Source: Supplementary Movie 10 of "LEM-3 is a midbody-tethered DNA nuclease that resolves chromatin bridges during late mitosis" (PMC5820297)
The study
The authors use early C. elegans embryos to study LEM-3, a DNA nuclease (orthologue of human Ankle1). They ask where it is during cell division and what it does when chromosome replication, condensation or repair is disturbed.

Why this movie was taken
It is part of a set testing altered versions of LEM-3. Here the endogenous, GFP-tagged LEM-3 carries two point mutations, Y556A and G558A, in its conserved GIY-YIG nuclease motif, made by CRISPR. The embryo was also treated with capg-1 RNAi, which depletes a condensin I subunit and so perturbs chromosome condensation. Two panels show the same embryo in grey scale: left, GFP::LEM-3 (the mutant protein); right, mCherry::H2B (histone, marks chromatin). The related figure analyses chromosome segregation in early embryos. Spinning-disk confocal imaging; the methods give one image every 10 s in general, but no clock or scale bar is seen in the supplied frames. Printed label: intensity scaled 0 / 20000.

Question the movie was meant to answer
Where, if anywhere, is the mutant LEM-3 signal seen during division, and how does the chromatin behave as cells divide?

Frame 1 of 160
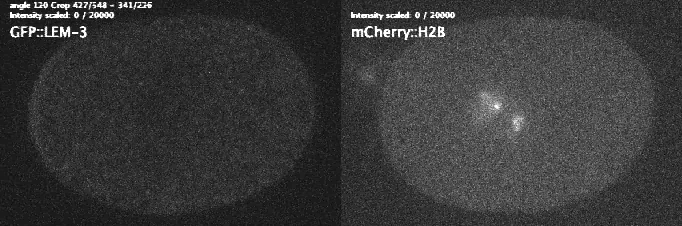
This is a one-cell C. elegans embryo, whose maternal and paternal pronuclei normally meet, condense their chromosomes and align them together on the first mitotic spindle. Sister chromatids then separate before cytokinesis cuts the zygote into a larger anterior AB cell and a smaller posterior P1. Condensin I helps compact and resolve the chromatids, so depleting its subunit CAPG-1 should leave some DNA linked between the separating sets. In related work, wild-type LEM-3 gathers at the midbody, the remnant of the spindle midzone squeezed by the furrow, where a nuclease could process such links. The Y556A/G558A protein tests whether an intact GIY-YIG motif is needed for that localization, or for dealing with lagging chromatin.

The embryo is still undivided, with no furrow. Its H2B-marked chromatin forms two close, irregular clumps near the cell centre, one with a compact bright spot. They are probably the two parental chromosome sets in late prophase or prometaphase, though one frame cannot rule out early separation. A faint H2B patch just outside one end is probably a polar body, which would mark the anterior. The mutant LEM-3 is weak and diffuse through the cytoplasm, with at most a slight rim at the cell edge and no enrichment on chromatin. With no midbody yet formed, this absence says little about the mutation.

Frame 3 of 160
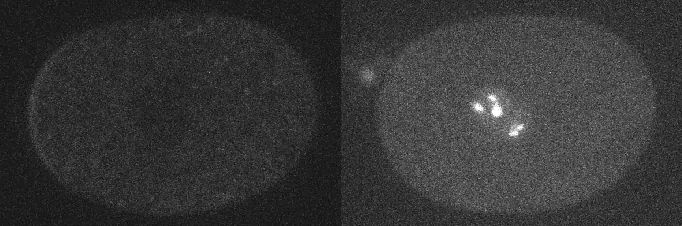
The embryo is still in the approach to its first metaphase, and the two parental chromosome sets now look more compact. H2B resolves into a few dense bodies, three in one group and a paired one in the other, with faint haze around them. The gap between the groups persists, and neither set has aligned on a shared plate or begun to separate.

In other work, condensin II drives prophase compaction inside the nucleus, and condensin I reaches chromosomes mainly after the nuclear envelope breaks down, so compaction despite CAPG-1 depletion is plausible. Still, the change appears in a single step and the polar body outside the cell also sharpens, so a focus shift probably accounts for part of it. The lumps alone do not establish a condensin defect.

Mutant LEM-3 stays diffuse, with a slightly clearer rim at the presumed anterior and no accumulation on the condensed chromatin. Its midbody recruitment remains untested because no furrow has formed.

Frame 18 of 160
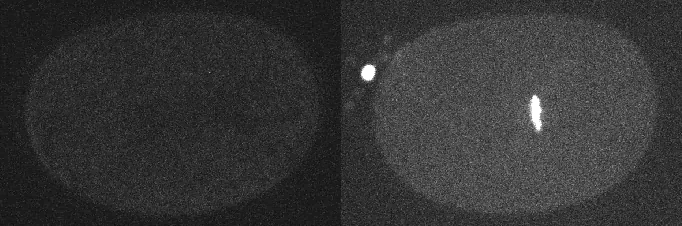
The zygote has brought its two parental chromosome sets onto one metaphase plate. The larger H2B group consolidates first while the smaller lags beside it; the two then draw together and flatten into a single narrow bar across the long axis. This rules out the early separation considered at first. Spindle microtubules attached along the holocentric chromosomes probably drive this alignment, which is complete enough despite capg-1 RNAi to leave no obvious stragglers in this plane. Condensin loss would be expected to show more clearly when sisters are pulled apart. A transient H2B dimming on the way also affects the polar body, so it is probably a focus change, not decondensation.

The chromatin has moved from slightly anterior of the cell centre to posterior of it, consistent with the stronger posterior cortical pulling known in this zygote. Mutant LEM-3 does not concentrate on the plate, and its faint anterior rim has faded. With no furrow yet, midbody recruitment is still untested.

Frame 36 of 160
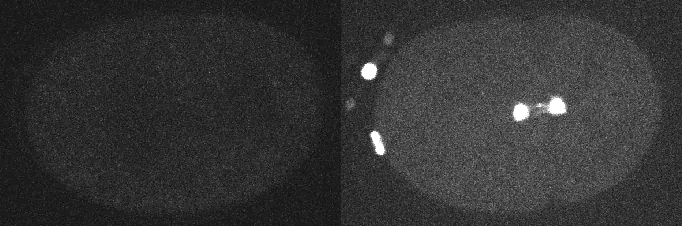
The zygote has entered anaphase, but its sister chromatids are not coming apart cleanly. The plate thickens, splits into two sets with trailing corners, and the sets then move toward opposite poles with H2B-marked chromatin still stretched between them. This chromatin bridge is what CAPG-1 depletion should produce: poorly compacted, entangled sisters stay linked while the spindle pulls. The sets separate quickly at first, then gain little distance, perhaps because the links resist. The bridge thins to a faint, uneven strand with a small lump nearer the posterior set. Stretching, topoisomerase II untangling or a shift out of focus could explain that, so it does not show the links are resolved.

Mutant LEM-3 shows no enrichment on the bridge or midzone. At most a shallow cortical dent suggests furrowing is starting, so midbody recruitment remains untested. A rod-shaped H2B body now at the anterior edge is probably the second polar body moving into view.

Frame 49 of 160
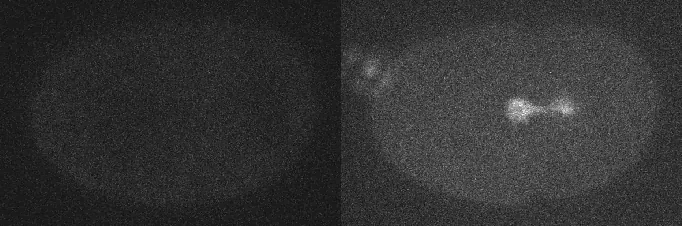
The zygote is probably passing into telophase and rebuilding daughter nuclei while its segregating chromatin remains joined. The compact H2B masses give way to broader, rounder, dimmer bodies, as expected when chromatin decondenses inside re-forming nuclei. Their abrupt dimming and partial recovery is partly a focus effect: the polar body fades only later, so the optical plane is also moving. The chromatin bridge, nearly lost when the masses dim, is again a continuous strand with tapered nuclear ends, so its earlier thinning was not resolution. The masses gain only a little distance, consistent with tangled sisters tethering the poles after CAPG-1 depletion.

Shallow cortical notches opposite each other, near the bridge, show that furrowing began, but they do not deepen and are barely evident by the end. The furrow may be stalled or relaxing, or simply outside this plane. Mutant LEM-3 stays diffuse, with none on the bridge; without a completed furrow, its midbody recruitment is still untested.

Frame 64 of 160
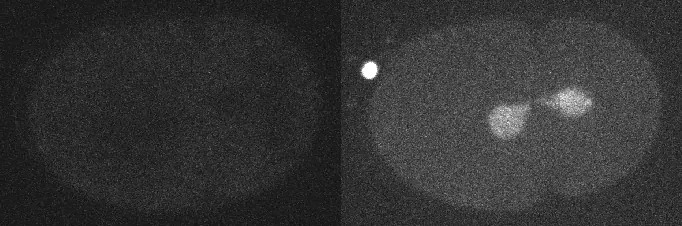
The embryo is now rebuilding two interphase-like nuclei while H2B-marked chromatin still tethers them. Both bodies swell and become smoother and more even, as expected when chromatin decondenses and the new envelopes import protein. They also move farther apart, their spacing growing by about half, and the bridge between them thins. By the end it is very faint beside the anterior nucleus, but it faded and recovered earlier with focus, so breakage is not established. Each nucleus keeps a beak pointing toward the other, a sign that its chromatin is, or recently was, under tension. The posterior nucleus also tapers on its far side, perhaps pulled by its centrosome.

The paired cortical notches in line with the bridge are deeper on average than before, so furrowing has continued rather than stalled, and closely pressed daughter membranes could hide the rest of the furrow without a membrane marker. Cytokinesis may therefore be well advanced. Mutant LEM-3 forms no focus there. In the authors' films, wild-type LEM-3 is a clear focus about 5 to 6 minutes after anaphase onset; this zygote is now about 7 minutes past it at 10 s per frame. That suggests failed midbody recruitment, although an out-of-plane midbody remains possible.

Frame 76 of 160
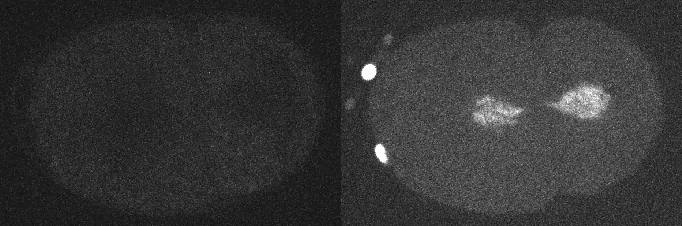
The two daughters are probably falling out of step, with the anterior nucleus (presumptive AB) starting to recondense its chromatin first. It changes from a smooth, round body to a ragged, streaky one with an indented outline, while the posterior nucleus keeps swelling and turns only slightly coarser. In normal embryos AB enters mitosis about two minutes before P1, so early prophase fits. Tension from tangled sisters could also deform the anterior nucleus, and its passing dimmings show that focus affects its appearance.

The posterior nucleus moves a little farther away, yet both beaks still face each other across the division plane. H2B between their tips flickers near background and is not visible at the end, so the link may be broken, or too thin or out of plane to detect. If it survives, AB would be re-entering mitosis with the previous segregation unresolved.

Mutant LEM-3 still forms no focus between the notches, but it is kept out of the nuclei: averaged over these frames it is about a quarter lower over the posterior nucleus and a tenth lower over the anterior one than in their cytoplasm. The posterior cytoplasm has also become about 15% brighter than the anterior, a difference that separate or nearly separate daughter cells could hold.

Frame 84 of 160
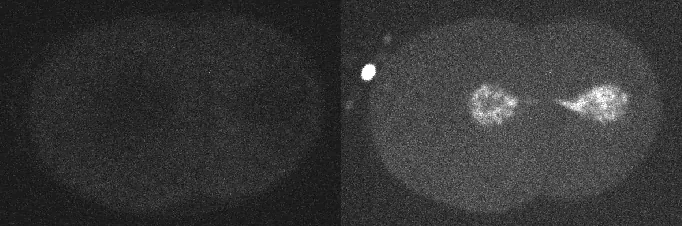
Both daughters now seem to be condensing their chromatin for the next division, while the previous segregation is still unresolved. H2B becomes coarser in the posterior nucleus too, so AB's lead over P1 looks smaller than I suggested. The anterior nucleus rounds up late in the interval, with clumps around a darker centre, as in prophase, when chromatin lies near the envelope. Its earlier ragged outline was therefore probably due partly to tension or a grazing section, not condensation alone.

The bridge remnants reach farther than they appeared to before. The anterior tail lengthens until only a small gap separates it from the posterior one, then fades to a faint trace as that nucleus rounds. Recoil after breakage could explain this, but one polar body also vanishes, so focus may be shifting. The posterior nucleus moves farther away and keeps a long tail, as if still tethered or slow to relax.

Mutant LEM-3 forms no focus at the division plane or on the tails.

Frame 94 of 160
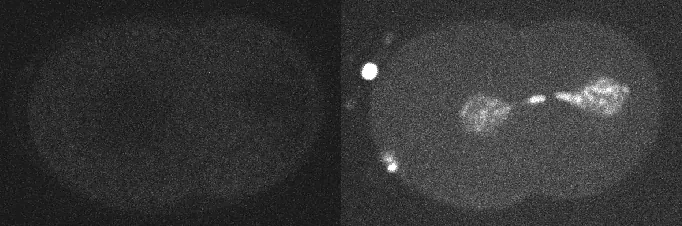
The two nuclei still carry the unresolved chromatin between AB and P1, so the failed segregation is persisting as the daughters approach mitosis. Both H2B tails fade, then return together as a polar body also comes into view, so focus explains much of this. The anterior tail returns at nearly full length, which argues against my suggestion that it had recoiled after breakage.

The two tails end bluntly on either side of a narrow gap near the division plane. The link may have been cut or pinched there, or a DNA strand too thin to detect may remain. Late on, the end of the anterior tail becomes a dense body on a faint stalk. The bridge chromatin may be condensing or retracting locally, though refocusing could contribute. Both nuclei stay granular, and the anterior one looks dimmer and less clumped, so progress through prophase is unclear.

Mutant LEM-3 remains diffuse, with no focus at the gap even when both tail ends are sharp. This strengthens the case for failed midbody recruitment.

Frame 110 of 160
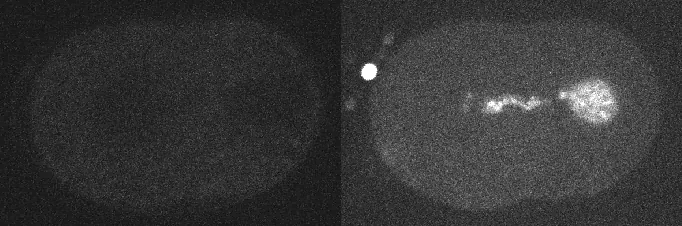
AB is probably entering mitosis ahead of P1, carrying the bridge chromatin with it. Its granular nucleus becomes ragged, and by about the middle of the interval its H2B has gathered into a dense clump at the base of the tail, leaving only faint specks on the far side. By the end, clump and tail form one wavy thread, as expected if the envelope has broken down and condensed chromosomes are free to move. One polar body fades during this change, so part of AB's chromatin may have left focus. P1 stays round and granular, consistent with prophase, so AB's lead is clearer than I recently suggested.

The gap between the tails widens late: AB's thread buckles and fades near the division plane, while P1's tail shortens to a small knob. Both suggest lost tension, probably through breakage or detachment, though a fine DNA link could remain.

Mutant LEM-3 forms no focus at the gap or on the thread. The cortical notches become shallower, but AB and P1 are probably separate cells already: P1's cytoplasm holds more than a tenth more LEM-3 signal than AB's, while unbound H2B drops at a curved boundary between them.

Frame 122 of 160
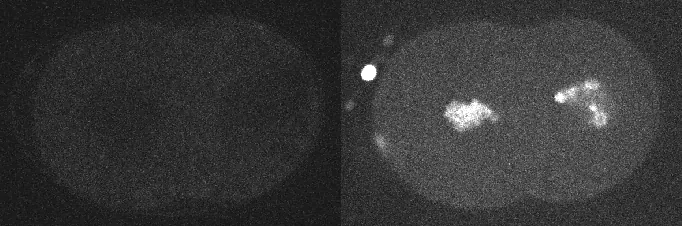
P1 now appears to follow AB into mitosis. Its round, granular nucleus coarsens, bends, then gives way to a dense arc of H2B around a dim centre, as expected when the envelope breaks down and condensed chromosomes move freely. AB had changed in this way about 16 frames earlier, a little under three minutes, so the normal AB-first order survives despite the failed segregation.

AB gathers its stretched thread into a broad mass, probably as its new spindle captures the chromosomes. The mass dims and then returns dense while a polar body reappears, so focus exaggerates its apparent compaction. Its tail steadily shortens away from the division plane, leaving a small H2B piece between the tails where the thread had ended. This supports breakage, although invisible DNA could still join them. The piece is gone at the end; it may have been reabsorbed or left focus.

Cortical notches are clearer again, but mutant LEM-3 forms no focus there or on the isolated piece.

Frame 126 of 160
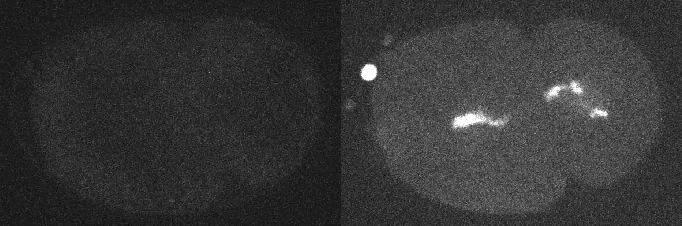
AB has probably reached metaphase. Its broad chromatin mass gives way to a narrow H2B bar, which is dense by the end. The bar runs along the embryo's long axis, as expected for a plate on AB's normally transverse spindle. A polar body fades at the first, abrupt narrowing, so focus contributes, but the bar then persists. A thinner tail still points toward P1, probably former bridge chromatin that the spindle has not aligned. It extends again after appearing almost gone, so the steady shortening I described was partly a focus effect.

P1 is still arranging its chromosomes. Its arc condenses into two bright pieces with only faint H2B between them, and no plate is evident. They may be joined outside this plane.

The cleft between the daughters deepens and tilts, probably because their cortices stiffen and round in mitosis. This favours two separate cells, though it does not prove abscission. Mutant LEM-3 still forms no focus at their boundary.

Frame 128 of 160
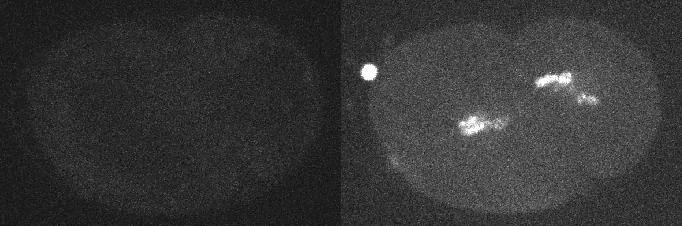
AB may be starting anaphase, with the former bridge chromatin still attached to its plate. Its bar first thickens and sprouts a short side projection. It then broadens across the embryo's long axis into two uneven bands of H2B with a dimmer strip between them. Sisters being pulled apart by AB's transverse spindle would give this pattern, but it appears in only the last frame, as the mass also dims, so plate tilt or refocusing could explain it. The tail toward P1 does not visibly split, as expected for chromatin poorly captured by the spindle or still entangled.

P1's chromosomes are still gathering. Two nearby pieces join into one bar, while a third stays apart but moves along with them toward AB. Their dimming and return midway is probably a focus effect, not decondensation.

The AB–P1 contact keeps tilting: one end of the cleft slides posteriorly while the other shifts toward the anterior. AB is probably elongating along its spindle inside the eggshell and pushing past P1. The posterior-sliding end flattens as it moves, but the opposite end stays deep, so the cleft has not simply relaxed. Mutant LEM-3 forms no lasting focus on the boundary or chromatin.

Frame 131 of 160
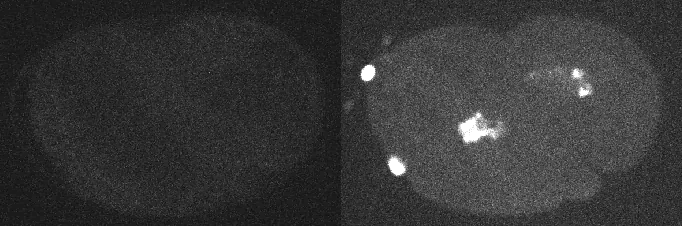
AB's chromatin is still not separating cleanly, which leaves its anaphase uncertain. After a brief fade, its H2B returns as two bands spreading apart at the anterior side but merging toward the tail. It ends as one dense, irregular mass, wider across the embryo's long axis, with a side projection. Sisters pulled by a transverse spindle but held together by entanglements would look like this. A tilted or disorganized plate would too, and my suggestion of anaphase onset remains unconfirmed. The tail toward P1 stays attached and undivided.

P1's bar and separate piece briefly form one continuous, bent chain, supporting the idea that they were joined outside the plane. The chain then fades to two bright lumps at its posterior end as a polar body brightens, so it has probably left focus rather than decondensed.

AB's cortex bulges into a small lobe beside the cleft, perhaps from mitotic contractility. Mutant LEM-3 remains diffuse, with no focus at the boundary or chromatin.

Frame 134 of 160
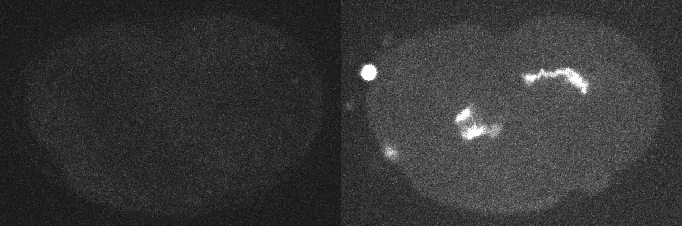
AB now appears to be in anaphase, which supports the onset I had left unconfirmed. Its dense H2B mass opens from a single block into two roughly parallel bars, separated across the embryo's long axis as AB's transverse spindle would pull them. The fading of a nearby polar body means focus may exaggerate the gap, but the split persists. The bars gain little distance at the end, and faint H2B lies between them, so entangled sisters may again be resisting the spindle after CAPG-1 depletion. The old bridge tail appears to stay with just one bar, a likely unequal inheritance of that chromatin.

P1's fragments return as one continuous, bent thread, confirming that the earlier fading was loss of focus. The thread is thicker posteriorly and has no clear split, so P1 still trails AB.

AB's lobe beside the cleft flattens, then partly returns, suggesting transient cortical activity. Mutant LEM-3 forms no focus between the separating bars or at the AB–P1 boundary.

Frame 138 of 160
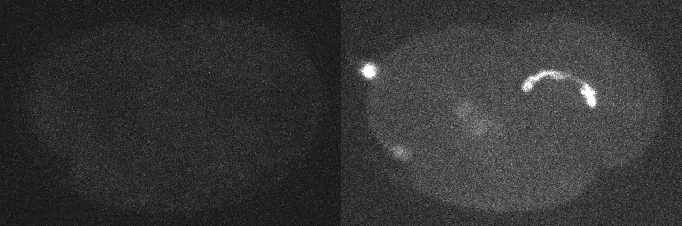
P1 is now stretching its chromatin along the embryo's long axis. Its wavy thread smooths into an arch, and a dense posterior block of H2B moves a little farther posteriorly as the connection to the rest thins to a faint strand. P1's spindle normally lies along this axis, so this could be early anaphase with sisters still joined after CAPG-1 depletion. However, the small knob at the anterior end barely moves, so the block may instead be most of P1's chromosomes on the spindle and the arch the old bridge tail. The smoothing suggests tension, but does not decide between them.

AB's two bars draw apart slowly, their spacing growing by roughly a tenth to a fifth over about half a minute, then fade to haze while the nearby polar body also dims, so AB has probably left focus. A gain this small but in the expected direction fits an anaphase in which tangled sisters resist the spindle.

AB's lobe flattens again and the opposite cleft softens, the latter possibly through refocusing. Mutant LEM-3 forms no focus at the boundary or along P1's thin strand.

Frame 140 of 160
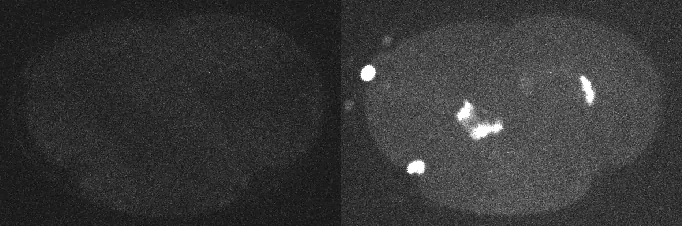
AB appears to be dividing while its sister chromatids remain linked. As refocusing restores AB and the polar bodies, its H2B again forms two unequal masses, at about the positions of the previous haze. They gain little further distance and faint H2B still spans the gap. This supports a stalled, tethered anaphase over a single plate. The old bridge tail projects from the larger mass only, again suggesting unequal inheritance.

AB's cortex now indents where the lower polar body sits, roughly in line with that gap, and the polar body shifts inward with it. The indentation could be AB's cytokinetic furrow starting, though refocusing could also reveal it.

P1's posterior H2B resolves into a narrow bar across the long axis and stays nearly stationary while the arch fades. The fading is probably loss of focus, not breakage. The lack of poleward movement favours a plate with a misaligned bridge tail over my suggested early anaphase.

Mutant LEM-3 forms no focus in AB's gap or at the AB–P1 boundary.

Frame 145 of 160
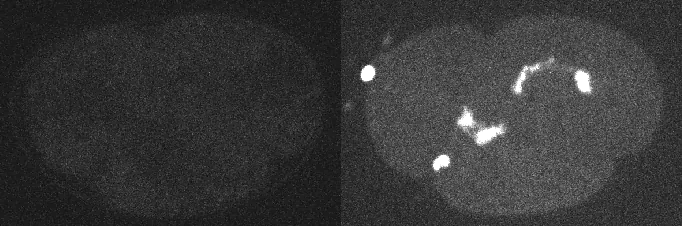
AB is probably starting cytokinesis while its chromatin is still joined. The lower polar body moves steadily inward frame after frame, carried by a deepening cortical indentation that points toward the gap between AB's two H2B masses. This sustained movement favours a real furrow over the refocusing I had allowed for. The masses shift slightly as a pair but gain essentially no separation, and hazy H2B still spans them, so the furrow may be closing on a tangled bridge, as in the zygote.

P1's arch returns as a bright, kinked thread, confirming that its fading was not breakage. Only a faint strand joins it to the posterior bar, which becomes shorter and thicker without splitting. The bar could be tilting or about to separate, but anaphase is not evident.

Mutant LEM-3 remains diffuse, with no focus at AB's furrow, on its bridge or at the AB–P1 boundary. The furrow is still too shallow for a midbody, so it is not yet a second test of recruitment.

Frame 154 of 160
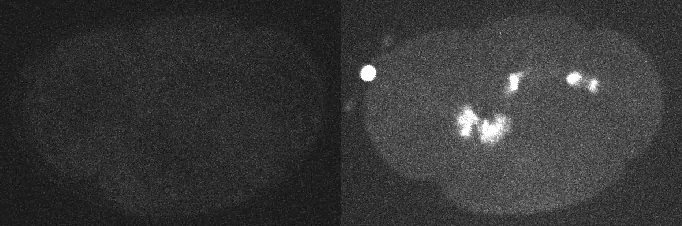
P1 has probably entered anaphase, supporting my reading of its posterior bar as a plate with misaligned bridge chromatin. The bar broadens, then resolves into two unequal H2B bodies that edge apart along the embryo's long axis, as P1's spindle would pull them. The thread's anterior end stays near the AB boundary without splitting, so the old bridge chromatin is being left out of this division. The arch between them fades, but may simply be out of focus.

AB's furrow is probably carrying the polar body deep between its daughters, although internalization could also explain this inward movement. AB's chromatin fades, then returns as two broader, hazier masses, suggesting telophase decondensation despite the focus change. They remain very close, as expected after tethered segregation. At the end the polar body is no longer distinct, perhaps defocused or overlapping the nearer mass.

Mutant LEM-3 forms no clear focus along the polar body's path or between AB's masses. A trace beside the anterior mass late on is no stronger than random specks elsewhere in the embryo, so very weak recruitment can be neither claimed nor excluded. No midbody is identifiable.

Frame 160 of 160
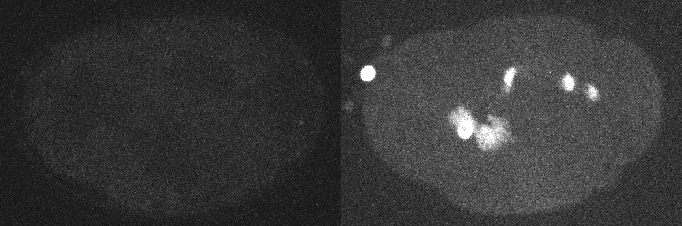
P1 continues a weak, tethered anaphase. Its two unequal H2B bodies separate only slowly as their axis tilts, and faint chromatin remains between them. The slow gain fits sisters still entangled after CAPG-1 depletion. The old bridge remnant near AB stays compact and undivided, outside this segregation. A cortical notch sharpens on one side of P1, close to the level of the gap between the bodies, probably the start of its furrow. The notch on the opposite side is not its partner: it is the older AB–P1 cleft, which has slid posteriorly.

AB's chromatin appears to be decondensing without having segregated cleanly: both masses become broader and softer, one horseshoe-shaped, yet remain almost touching. A compact round body emerges against the anterior mass. It is probably the polar body, supporting the overlap I suggested, though dense chromatin could look similar.

Mutant LEM-3 ends without a clear focus at either division or on any bridge. In later work this double mutant also failed to gather at the first midbody but was seen there at low levels in later divisions. Substitutions that disable catalysis alone still localized in unperturbed embryos, while G558A was predicted to clash sterically (PMC11975286). A distorted nuclease domain may therefore explain the loss better than missing cleavage. This movie alone cannot show that the mutation worsens segregation.

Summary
In the one-cell *C. elegans* embryo, spindles align and separate replicated chromosomes, condensin helps resolve sister chromatids, and furrows divide the cells. Here, after capg-1 RNAi, alignment succeeded but clean separation did not. Times assume 10 s per frame, since no clock is shown. The parental chromosomes formed one plate by frame 18 (about 3 min). By frame 36 (6 min), anaphase had stretched an H2B bridge between the sets. Nuclei re-formed with beaks pointing at each other by frame 64 (10.5 min), and the embryo divided, as far as can be seen, into AB and P1, whose cytoplasms came to differ in LEM-3 level. The visible bridge later parted near their boundary, although thin DNA could have remained. Both cells nevertheless re-entered mitosis, AB around frame 105 (17.5 min) and P1 by frame 122 (20 min). AB formed two unequal, still-linked masses by frame 134 (22 min), then probably furrowed and decondensed its chromatin, while the AB–P1 contact tilted. P1 entered a weak anaphase by frame 154 (25.5 min), leaving a remnant beside AB at frame 160.

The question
Mutant LEM-3 was seen as weak cytoplasmic signal, with an early rim at the presumed anterior, later kept out of the nuclei and brighter in P1 than AB. It formed no focus above noise at the AB–P1 boundary (frames 45–122) and none clearly above noise in AB's later division (frames 134–160). The same measurement readily finds wild-type LEM-3 at this boundary in the authors' Movies 1 and 5, from about 5 to 6 min after anaphase onset. In Movie 5, also capg-1 RNAi, it persists there for many minutes. This supports lost midbody localization at the first division, although no marker identified a midbody here, tags may differ and weak recruitment could be hidden. It need not mean that cleavage is required. In later work this double mutant failed to gather at the first midbody but appeared weakly in later divisions; catalytic-only substitutions localized in unperturbed embryos, and G558A was predicted to disturb the fold (PMC11975286). The chromatin answer is clearer: bridging (frames 36–64), persistent tails (84–122) and poor segregation in the next division (134–160). Slow first separation also occurs in Movie 5 with wild-type LEM-3, so it fits CAPG-1 loss; without the mutant alone, single embryos cannot show what the mutation adds.

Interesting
First, P1 seems to leave the old bridge chromatin out of its anaphase: a compact, undivided piece stays near AB at frame 160. It may lack working kinetochores or be snagged at the boundary, and could become a micronucleus. Confidence is moderate. Z-stacks with kinetochore, membrane and lamin markers would test this.

Second, both daughters enter mitosis despite unresolved segregation, with little sign of delay. AB's chromosomes came free about 14 min after the first anaphase onset and P1's just under 3 min later, close to the 14 min and about 2.5 min in the untreated embryo of Movie 1. Early embryos may simply tolerate such bridges. This compares single embryos, so timing should be repeated in many, with and without the checkpoint kinases ATL-1 and CHK-1.

Third, a polar body moves inward beside AB's gap (frames 140–154), and a round body later lies against AB's chromatin. AB's furrow may carry it in, or it may be engulfed; AB blastomeres normally engulf the second polar body (PMC11581207). Movement is clear, mechanism and identity uncertain. Membrane and phagosome markers, with ced-1 RNAi to hinder engulfment, could separate these.

